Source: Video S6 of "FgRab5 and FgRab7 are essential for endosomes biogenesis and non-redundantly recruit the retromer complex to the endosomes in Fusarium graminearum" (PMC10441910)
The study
The authors ask how the retromer, a protein complex that sorts cargo proteins from endosomes back to the trans-Golgi network, relates to the Rab GTPases of this wheat-infecting fungus. They image GFP-tagged retromer subunits in living hyphae of the wild type (PH-1) and of Rab gene deletion mutants.

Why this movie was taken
It belongs to a set of eight time-lapse movies showing FgVps35-GFP or FgVps17-GFP in different strains. Here the strain is ΔFgrab7, which lacks the FgRAB7 gene. Green is FgVps35-GFP, the central subunit of the retromer's cargo-selective part; no other marker is shown. Single panel, one hypha, laser confocal microscopy (the methods say single focal plane unless noted otherwise). 58 frames, about 1 s apart; the printed clock runs from 0 to 57.802 s. Scale bar 10 µm. The frames carry no strain label; identification rests on the file number and caption.

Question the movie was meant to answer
How is FgVps35-GFP distributed in a living hypha without FgRab7, and does that distribution change over about a minute?

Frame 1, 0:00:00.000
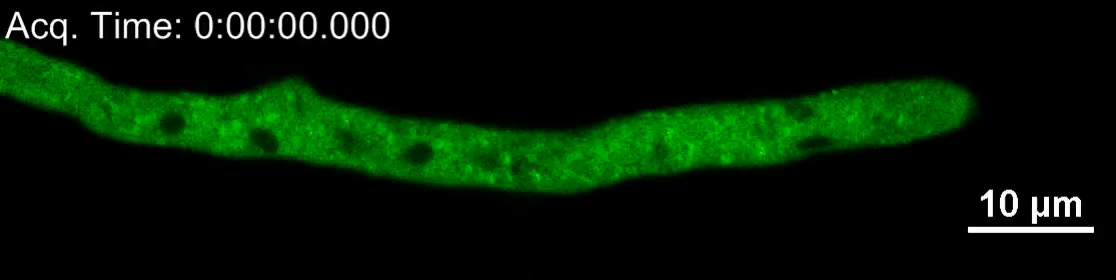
Without FgRab7, most FgVps35-GFP in this hypha appears to be dispersed through the cytosol rather than gathered on endosomes. The signal fills the cell up to its rounded tip, with only a fine mottle and none of the bright, discrete puncta expected of a membrane-bound coat.

Vps35 is the scaffold of the Vps26-Vps29-Vps35 trimer, which selects cargo such as vacuolar sorting receptors for return from endosomes to the trans-Golgi network. In yeast and animal cells, GTP-loaded Rab7 on late endosomes binds this trimer and helps hold it on the membrane, while the Vps5-Vps17 sorting nexins bind PI3P and shape the carrier tubules. The experiment asks whether the fungal trimer depends on its Rab7 in the same way. If it does, the protein should still be made but lack a place to dock, which fits the strong diffuse signal here.

Several sharply bounded ovals, about 2 µm across, exclude FgVps35. They could be vacuoles or nuclei, since a fusion this large should stay out of both; without a second marker I can't tell. The faint mottle may be residual membrane-bound retromer, crowding by unlabelled organelles, or detector noise. Grains that persist and travel in later frames would favour the first.

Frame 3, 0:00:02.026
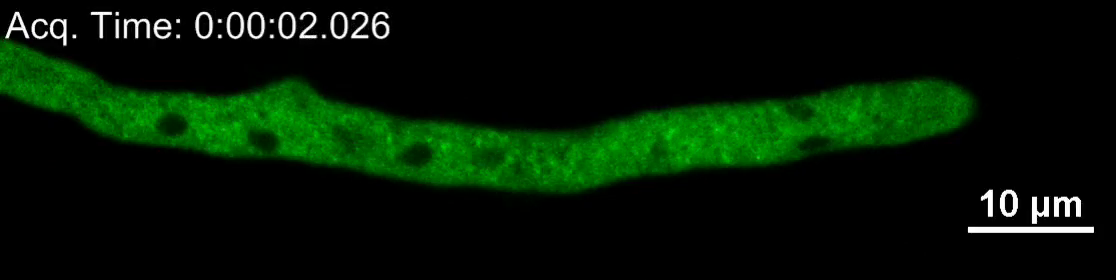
FgVps35 stays dispersed through the cytosol over these two seconds, and no endosome-like punctum forms or sets off along the hypha. Yet much of the faint mottle holds its arrangement. Between the large organelles, the fine pattern at 2 s still correlates at about 0.6 with the pattern at 0 s, whereas detector noise would start afresh each second. A grain about 7 µm tipward of the bend and another beside the dim oval nearest the bend keep their places, while a brighter patch at the base of the side bulge fades.

A free trimer should diffuse a micron or more within a second, so a pattern that lasts needs something slower behind it: a small membrane-bound pool, or cytosol crowded between unlabelled organelles. The grains are weak, no more than about half again as bright as their surroundings, so neither reading is settled. Retromer on fast endosomes could also escape notice, since fungal endosomes can travel microns per second.

The main FgVps35-free ovals keep their positions, as large organelles would. The dim oval nearest the bend becomes better defined while a small irregular void beside it fades, probably by drifting through the focal plane.

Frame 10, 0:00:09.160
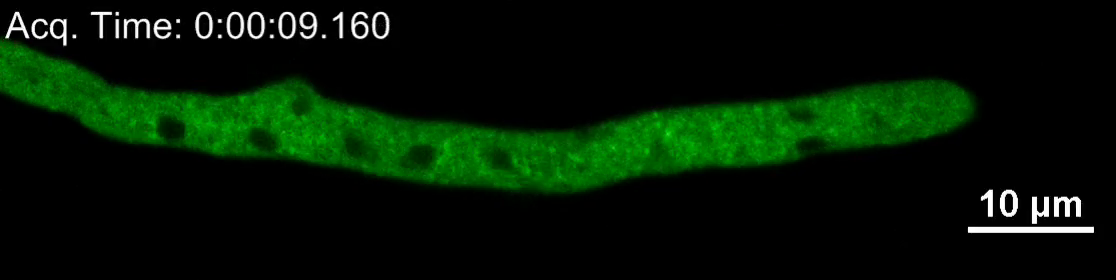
FgVps35 remains dispersed without FgRab7, while the organelles that exclude it jostle within the cytoplasm. The void in the side bulge sharpens by 4 s, blurs, then is crisp again at 9 s. The larger void just behind the bend almost fills in at 6 s and is dark again by 8-9 s, with its centre hardly displaced. Such reversals fit organelles bobbing through a thin focal plane better than compartments forming and dissolving. The two rearmost voids stay nearly in place.

None of these organelles gains a lasting bright rim, so FgVps35 isn't visibly accumulating on their membranes. If they are vacuoles, their modest size would fit the loss of Rab7: in yeast, Rab7/Ypt7 brings vacuoles together for fusion, and in this fungus losing FgMon1, the likely activator of FgRab7, fragments them (PMC4674805). Nuclei of similar size remain possible, and no fusion or division is visible here.

Some weak grains last. One about 7 µm tipward of the bend, beside a faint void, stays within a few tenths of a micron throughout. That rules out noise for this grain and allows a little membrane-bound retromer or locally crowded cytosol, but no grain travels as an endosome would.

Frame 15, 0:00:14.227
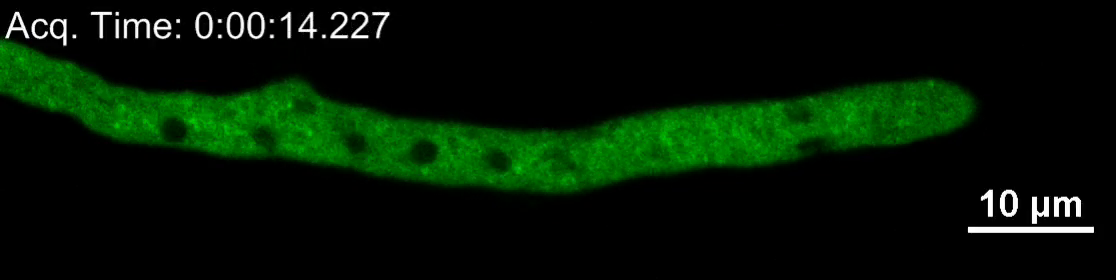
FgVps35 still fills the cytosol without FgRab7, and one of the organelles excluding it lurches on its own. The mid-hypha void just tipward of the side bulge stretches to about 2.6 µm by 10 s, its centre moving about half a micron tipward within a second, then becomes compact by 13 s and slips back. Its neighbours move less and not in step with it, which argues against bulk cytoplasmic flow or stage drift and probably reflects local cytoskeletal tugging or active jostling.

Other outlines also change within seconds. The void beneath the bulge shifts a few tenths of a micron and dims at 11-12 s, while the bulge void broadens at 12 s, then becomes faint and irregular. Soft vacuoles could deform this way, but so could nuclei, and rotation or movement through the focal plane could look the same. The elongated phase doesn't establish fusion. A faint void near the bend by 13-14 s has probably come partly into focus.

Brief bright grains beside the bulge void can't be followed for long, but the weak grain about 7 µm tipward of the bend still holds its place. It doesn't brighten into a discrete punctum, so renewed endosomal recruitment isn't evident.

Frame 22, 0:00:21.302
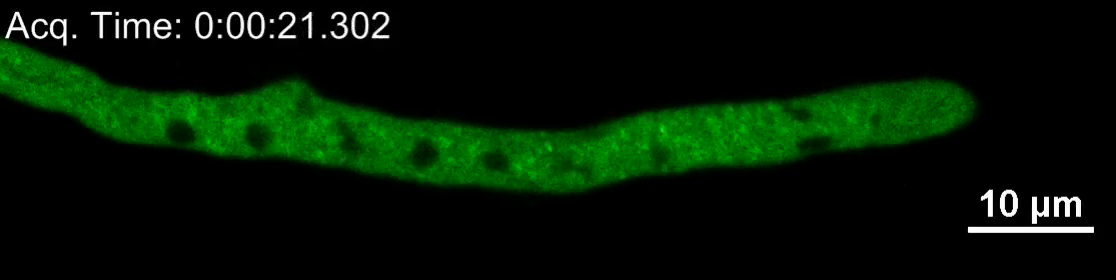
FgVps35 stays largely cytosolic without FgRab7, while the organelles it can't enter keep moving independently. The rearmost void slips about half a micron tipward and the next one moves back by a similar amount, so the gap between them narrows from roughly 7 to 6 µm while the two larger voids behind the bend barely move. Converging neighbours are hard to explain by bulk flow and fit local cytoskeletal pulling or jostling, though the movie doesn't show which. They don't touch or fuse.

Tipward of the bend, a dim void that was faintly present in the first seconds and then lost darkens again from about 16 s, as an organelle returning to the focal plane would. The bulge void does the reverse: crisp and angular at 15-16 s, it elongates and fades by 20-21 s. The mid-hypha void beside the bulge draws out obliquely by 21 s.

Two weak grains persist through these seconds. One sits beside the void tipward of the bend and creeps less than half a micron; the other stays beside the rearmost void. They are only about half again as bright as the cytosol around them. They could be residual membrane-bound retromer or cytosol crowded against organelles, and neither shuttles along the hypha.

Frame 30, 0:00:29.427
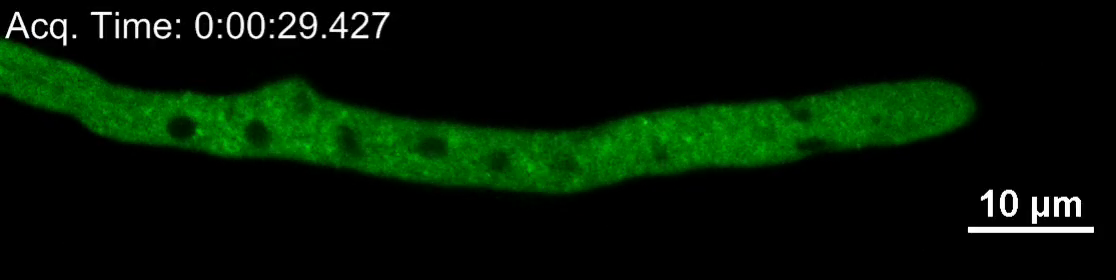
FgVps35 remains largely cytosolic without FgRab7, while one of the organelles excluding it moves and changes shape. The larger void just behind the bend stays nearly round, about 2 µm across, until roughly 26 s. By 28-29 s it is an oval about 2.3 µm long and little more than half as wide, displaced about half a micron tipward and toward the nearer wall. Its neighbours don't travel with it, so a local pull or push, probably cytoskeletal, fits better than bulk flow. A soft vacuole or a nucleus under tension could stretch this way, though tilting through the focal plane could look similar. No second void joins it, so the lengthening isn't evidence of fusion.

The next void tipward fades at 22 s, recovers and fades again, as focal bobbing would produce. Beside the bulge, the mid-hypha void bears a narrower lobe toward the bulge-side wall at 25-27 s, which could be part of a deforming body or a second organelle partly in focus.

From about 27 s a brighter band recurs just tipward of the stretching organelle. Its position ahead of a moving body suggests cytosol crowded there, though residual bound retromer is possible. A weak grain beside the rearmost void also keeps its place to about 28 s without brightening into a discrete punctum.

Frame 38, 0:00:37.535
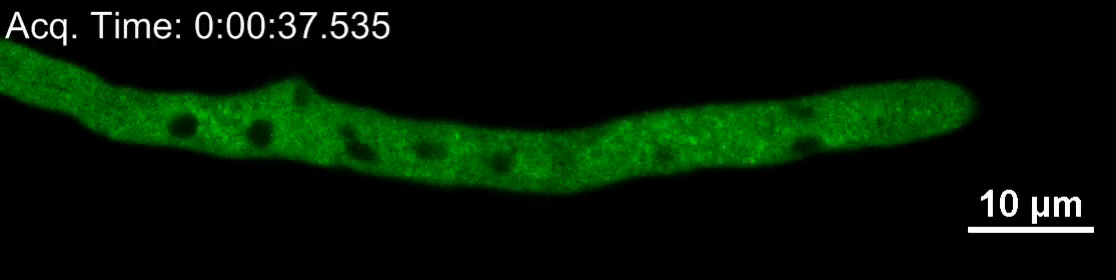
FgVps35 remains spread through the cytosol without FgRab7, and the clearest change is in an organelle that excludes it. Just tipward of the side bulge, a dim, narrow void extends obliquely by 32 s. At 33 s its lower part lies as a dark oval about 2.8 µm long nearer the wall opposite the bulge, while a smaller, fainter lobe stays behind near the bulge-side wall, with FgVps35 briefly almost filling the gap between them. The gap closes again within a second or two and the two-lobed form persists to 37 s. Two adjoining vacuoles, or nuclei, shifting past each other would fit the momentary gap; a single vacuole stretching under cytoskeletal pull remains possible. Neither fission nor fusion is established.

Its tipward neighbour carries on about half a micron tipward to 31 s and becomes rounder, then returns by about 1 µm and dims by 36 s. An excursion that reverses within seconds fits local tugging on a deformable or tilting organelle and further weakens fusion as the reason for its earlier lengthening.

FgVps35 forms no lasting rim on either organelle. Weak grains between the two rearmost voids and well tipward of the bend hold nearly the same places for most of these seconds, so some slow or bound FgVps35 is possible, but none brightens or travels.

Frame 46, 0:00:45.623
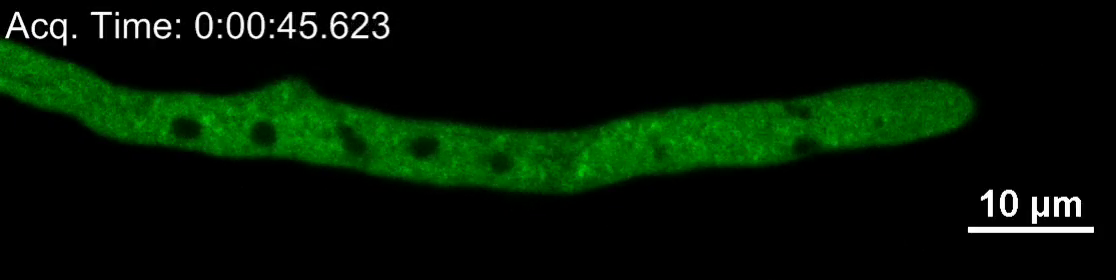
FgVps35 stays largely cytosolic without FgRab7, but its texture shows clear local persistence. Between the two rearmost voids, a patch of weak grains keeps nearly the same place through all of these seconds and stands out most as a short oblique streak at 41-42 s. Another grain about 9 µm tipward of the bend also holds its position. Detector noise wouldn't repeat like this, so a little residual membrane-bound retromer is possible, as is denser cytoplasm squeezed between organelles. Neither patch travels, and no rim forms around the voids.

The void beneath the side bulge slips a few tenths of a micron rearward by 40 s, then returns tipward by 45 s, still round. This back-and-forth fits local jostling better than sustained transport. The bulge void fades after 40 s and is almost lost by 45 s, probably leaving the focal plane.

The two-lobed organelle now looks like one continuous oblique body. A single flexible vacuole or nucleus could look like this, but so could two touching organelles overlapping in this plane, and fusion can't be excluded. Its tipward neighbour regains a crisp outline from about 40 s, another reversal consistent with refocusing.

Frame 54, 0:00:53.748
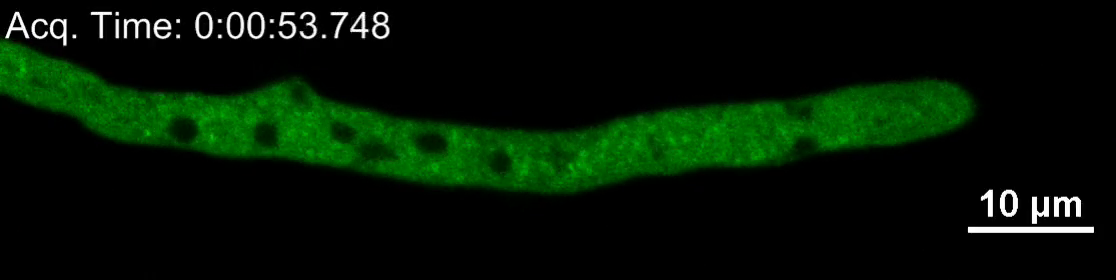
FgVps35 stays largely in the cytosol without FgRab7, while the oblique organelle just tipward of the side bulge resolves into two. Its outline alternates between one elongated body and two unequal lobes until about 51 s. By 53 s a compact oval lies nearer the bulge-side wall and a fainter one lies tipward near the opposite wall, their centres about 3 µm apart with FgVps35-filled cytosol between them. The smaller body sits where the smaller lobe stood at 33 s, when a gap also opened briefly, so two adjoining vacuoles, or nuclei, that overlapped and then slid apart seem more likely than one flexible body. Fission of one vacuole remains possible, since a connection could have lain outside the focal plane.

The void beneath the bulge slips about 0.8 µm tipward by 49-50 s and then mostly returns, again suggesting local jostling. The bulge void reappears from 48 s, supporting a loss of focus earlier rather than disappearance.

No lasting FgVps35 rim or punctum marks the separating organelles, so retromer isn't visibly recruited there. A cluster of weak grains just tipward of the void at the bend does last from about 45 to 52 s, drifting under a micron. It may be residual bound FgVps35 or cytosol crowded beside that organelle.

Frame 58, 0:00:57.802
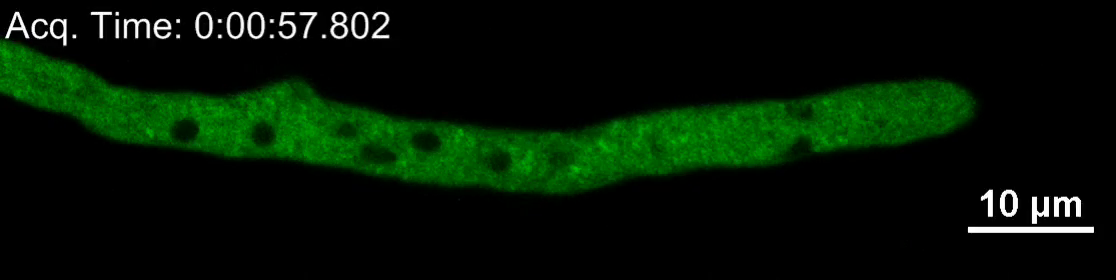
FgVps35 ends the minute as it began without FgRab7, spread through the cytosol to the tip with no bright, travelling puncta. Weak grains near the bend hold their places through these last seconds, so a small bound pool can't be excluded. The companion wild-type movie looks quite different: FgVps35 crowds into bright puncta along the hypha, about 36 per 100 µm² at more than 80% above their surroundings, where this hypha has almost none. That contrast fits a retromer trimer that has largely lost its membrane docking, as reported for the rice blast fungus without its Rab7 (PMC7814966), although one hypha per strain can't prove it.

The two organelles that came apart beside the bulge stay about 3 µm apart with FgVps35 between them, both slipping slightly tipward. The bulge-side one shrinks and dims while its partner sharpens, so they probably lie at different depths. Lasting separation favours two distinct bodies, though recent fission remains possible. The next organelle tipward slips about 0.4 µm back toward them, again arguing against bulk flow. The bulge void fades once more, while one at the bend sharpens and then softens, as focal bobbing would produce. The cytoplasm stays mechanically active while FgVps35's overall distribution doesn't change.

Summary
Retromer sorts cargo such as vacuolar receptors off endosomes toward the trans-Golgi network, and in yeast and animal cells GTP-loaded Rab7 helps hold its Vps26-Vps29-Vps35 trimer on the membrane. In this hypha lacking FgRab7, FgVps35 stays spread through the cytosol to the tip from 0 to 57.8 s. The mottle isn't all flicker: weak grains, rarely more than half again as bright as their surroundings, hold nearly the same places for ten seconds or more, one beside a void tipward of the bend for over 20 s. None becomes a bright punctum or is seen to run along the hypha.

Meanwhile the organelles that exclude FgVps35, vacuoles or nuclei, move locally. The rearmost slips about 1 µm tipward overall, while its neighbour moves back by 29 s, returns by 45 s and swings about 0.8 µm tipward and back by 54 s, so bulk flow is unlikely. Others fade and return as they bob through the focal plane. Beside the side bulge, an organelle shows a second lobe from about 25 s, a brief gap at 33 s, and by 53 s appears as two bodies about 3 µm apart. Two overlapping organelles sliding apart fits best, and fission remains possible. FgVps35 forms no visible rim on any of them.

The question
Without FgRab7, FgVps35-GFP is mainly diffuse in the cytosol and excluded from large organelles, and this distribution doesn't change over the minute; the roughly 15% overall dimming affects the whole hypha and fits bleaching. The companion wild-type movie, at the same scale, shows about 36 bright FgVps35 puncta per 100 µm² by a cutoff that almost nothing here passes. The ΔFgrab5A movie also keeps FgVps35 puncta, so not every Rab deletion disperses it.

The movies only partly address mechanism. Loss of FgRab7-dependent docking fits, and in the rice blast fungus MoVps35 interacts with the Rab7 MoYpt7 and becomes cytoplasmic without it (PMC7814966). Lost endosome identity, disrupted trimer assembly or GFP cleaved from the fusion would also fit. The weak, lasting grains could be residual bound retromer or cytosol crowded between organelles; an endosome marker would tell. More hyphae, a complemented strain and a blot for intact fusion are needed.

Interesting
1. Two FgVps35-free zones sit against opposite walls about 14 µm behind the tip, with cytosol between them, throughout the movie. One is drawn out along its wall at first, then becomes shorter and shifts about 1 µm rearward, which a fixed septum site shouldn't do, so organelles such as vacuoles are more likely. I'm confident of the arrangement and unsure of its identity. A vacuole-lumen dye and calcofluor would distinguish these.

2. The tip doesn't advance detectably in 58 s. The wild-type FgVps35 hypha shows no clear advance either, while a ΔFgrab7 hypha carrying FgVps17-GFP advances about 2 µm in the same time. Loss of FgRab7 therefore doesn't by itself stop growth; a pause or mounting stress is more likely. Longer brightfield movies of many hyphae per strain would test it.

3. The last 14 µm holds few large FgVps35-free organelles, only a small, faint void about 8 µm behind the tip that recurs from start to end, while many lie farther back. This could reflect vacuoles or nuclei being kept from the apex. The pattern is moderately certain, since one focal plane can miss organelles. Z-stacks with vacuolar and nuclear markers in both strains would test it.

